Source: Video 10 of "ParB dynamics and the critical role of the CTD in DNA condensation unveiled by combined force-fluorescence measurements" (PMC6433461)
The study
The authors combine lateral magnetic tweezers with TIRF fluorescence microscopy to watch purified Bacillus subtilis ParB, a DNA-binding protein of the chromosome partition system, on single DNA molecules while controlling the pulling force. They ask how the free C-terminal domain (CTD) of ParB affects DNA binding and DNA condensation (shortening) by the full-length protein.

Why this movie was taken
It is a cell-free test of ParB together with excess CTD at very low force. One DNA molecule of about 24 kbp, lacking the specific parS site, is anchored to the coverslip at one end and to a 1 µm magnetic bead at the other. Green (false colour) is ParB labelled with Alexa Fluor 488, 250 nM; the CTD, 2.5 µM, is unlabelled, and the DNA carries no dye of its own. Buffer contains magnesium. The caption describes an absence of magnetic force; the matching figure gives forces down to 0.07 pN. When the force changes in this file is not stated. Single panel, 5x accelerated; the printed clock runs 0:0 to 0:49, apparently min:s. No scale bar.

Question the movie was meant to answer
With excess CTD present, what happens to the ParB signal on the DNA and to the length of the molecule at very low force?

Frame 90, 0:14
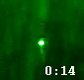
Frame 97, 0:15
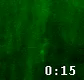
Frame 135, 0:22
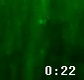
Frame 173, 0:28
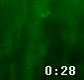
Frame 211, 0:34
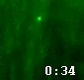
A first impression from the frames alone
ParB tail disappears for good as the DNA re-extends: possible anchor slip or loss of a surface-held DNA segment. Seen: the patch keeps a near spot and a far tail through the first shortening (to about 0:19). At 0:20, as the bead starts outward, the tail goes dark within a few frames. It does not return, even when the tether is slack again from 0:41 to 0:44. By 0:28 to 0:33 the bead foci lie beyond where the dark bead body sat at the opening, by very roughly one tail length. The opening distance from tail end to dark body looks similar to the later maximum distance from near spot to bead. Inference: the DNA end, or a surface-stuck stretch, moved up to the near spot, so the whole tether shifted outward. With ParB still in solution, DNA left in place should have been able to rebind ParB, so bleaching alone fits poorly. If so, part of the later length gain is not a response to force or to ParB.

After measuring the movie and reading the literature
Tail behind the DNA's anchor spot abruptly vanishes
In the one movie where it was seen, the glowing ParB tail behind a DNA molecule's apparent anchor spot vanished within about two frames as the slack DNA was drawn out and did not come back, and the spot itself later vanished as the bead ran off, which fits weak sticking to the glass giving way, although the DNA itself could not be seen.

Cause could not be tested: the DNA is undyed, and force, bead centre and pixel size are missing. Two available tests also failed to support a shift of the whole tether. The bead's bright spot sits at row 46 in both slack periods, and when the tail vanished its signal did not appear at the near spot or just above it: the total fell from 1770 to 916.

What is seen is one event in one molecule. A thin ParB tail, about 8 px long, lies behind the near spot, on the side away from the bead. As the bead leaves its slack position, tail signal falls from about 19 grey levels to 8 and 2 in frames 125 and 126 and stays near 4. The step, -18.2, is far beyond the largest of 90 control boxes in the same frames, -3.2. The near spot keeps its place but dims by about half. At frames 288-289 it vanishes as the bead runs off, after a strand is seen leading up from it. An apparent earlier tail drop near frame 18 is not counted, because one tether-free box matches it.

The loss is too quick for ParB unbinding, about 9 s, or bleaching, about 28 s. Lack of recovery is weaker evidence than first claimed, because the paper's own recovery curve is incomplete after 25-35 s. Inference: DNA stuck weakly to the glass came free. The bead was then only about 12 px from the near spot; a bare chain with an assumed pixel size would carry about 0.03 pN. I put this at about 50%. A second DNA molecule on the bead (22%) fits the halved signal, and a shed ParB patch (15%) fits the missing signal.

The first reader's claim of an outward shift by one tail length is not established; later reach is greater, but force was changing.

None of five other movies (Videos 2, 7, 8, 9, 11) shows such a loss, but none repeats the same slack-and-pull cycle. Video 9 keeps its tail.

The authors already attribute the anchor dot and unrecovered length to DNA sticking to the surface. Figure 5C shows no tail loss. Nearest work opened, PMC5831119 and PMC4191378, describes related adhesion and anchor limits. What remains is one technical example, a caution for reading length from this movie, and no evidence about ParB itself.

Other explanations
1. Two DNA molecules on one bead, one ending at the tail and one at the near spot, lost in turn. About 22%. For: two separate losses; total signal in the anchor region halves (1770 to 916) and near-spot signal falls. Against: signal just above the near spot does not fall (276 to 289), though bead height also changed.
2. A labelled ParB patch or aggregate on or beside the glass that came off. About 15%. For: lost signal does not reappear on the tether; possible earlier drop without bead motion. Against: it is a thin line on the tether axis and vanishes just as the bead moves.
3. Bleaching or unbinding of ParB from DNA left in place. About 5%. Too slow for a two-frame loss. Incomplete recovery in the paper's own curve makes the lack of recovery weaker evidence than the first reader assumed.
4. Tail lifted out of the illuminated layer but still attached. About 5%. Should return in the second slack period; it does not.
5. Compression or display artefact. About 3%. Local step, far beyond same-frame controls, and lasting.
Inside the main explanation: the DNA end slid to the near spot (first reader), a loop was freed, or a dangling end retracted. The unchanged slack position speaks against the first as a shift of the whole tether, and the absent gain at the near spot speaks against retraction onto it; neither is excluded.

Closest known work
Nearest: PMC6433461 (source, opened). Same: DNA sticking non-specifically to the surface at low force, given as the cause of the anchor dot and unrecovered length. Different: it does not describe a tail behind the dot, its abrupt loss, or final tether loss. PMC5831119 (opened, keyword passages): same instrument and protein; 4 pN used to release non-specifically bound beads before measurement. Same kind of surface adhesion, but of beads and before imaging. PMC4191378 (opened, keyword passages): digoxigenin anchors stand about 25 pN, and beads on several DNA molecules must be screened for; same class of tether problems at much higher force, without fluorescence. PMC5731820, PMC10681803, PMC11317135, PMC8299390: seen only as search abstracts. What is left as new: one example of ParB signal behind the anchor spot vanishing in a step on re-extension, then the spot vanishing as the bead runs off. Searches 22-25, 33 and 34 cover titles and abstracts only.

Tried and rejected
Dark-body tracking: unstable, not used. Gain in reach versus tail length: cannot be tested without force and bead centre. Shift of slack position: none. Transfer of lost signal to the near spot or just above: none. Early stepwise loss at frames 16-21: withdrawn as evidence, one tether-free control box matches it. Whole-movie control boxes: one box rises by 30.8 where a particle lands at top left. Repeated frames: none found. Other movies: no abrupt anchor-end loss in Videos 7, 8, 9, 11; in Video 2 the lower end dims slowly from 7 to 3 grey levels, with a darker display in the last fifth. Two-tether test by signal above the near spot: weak, bead height differs.

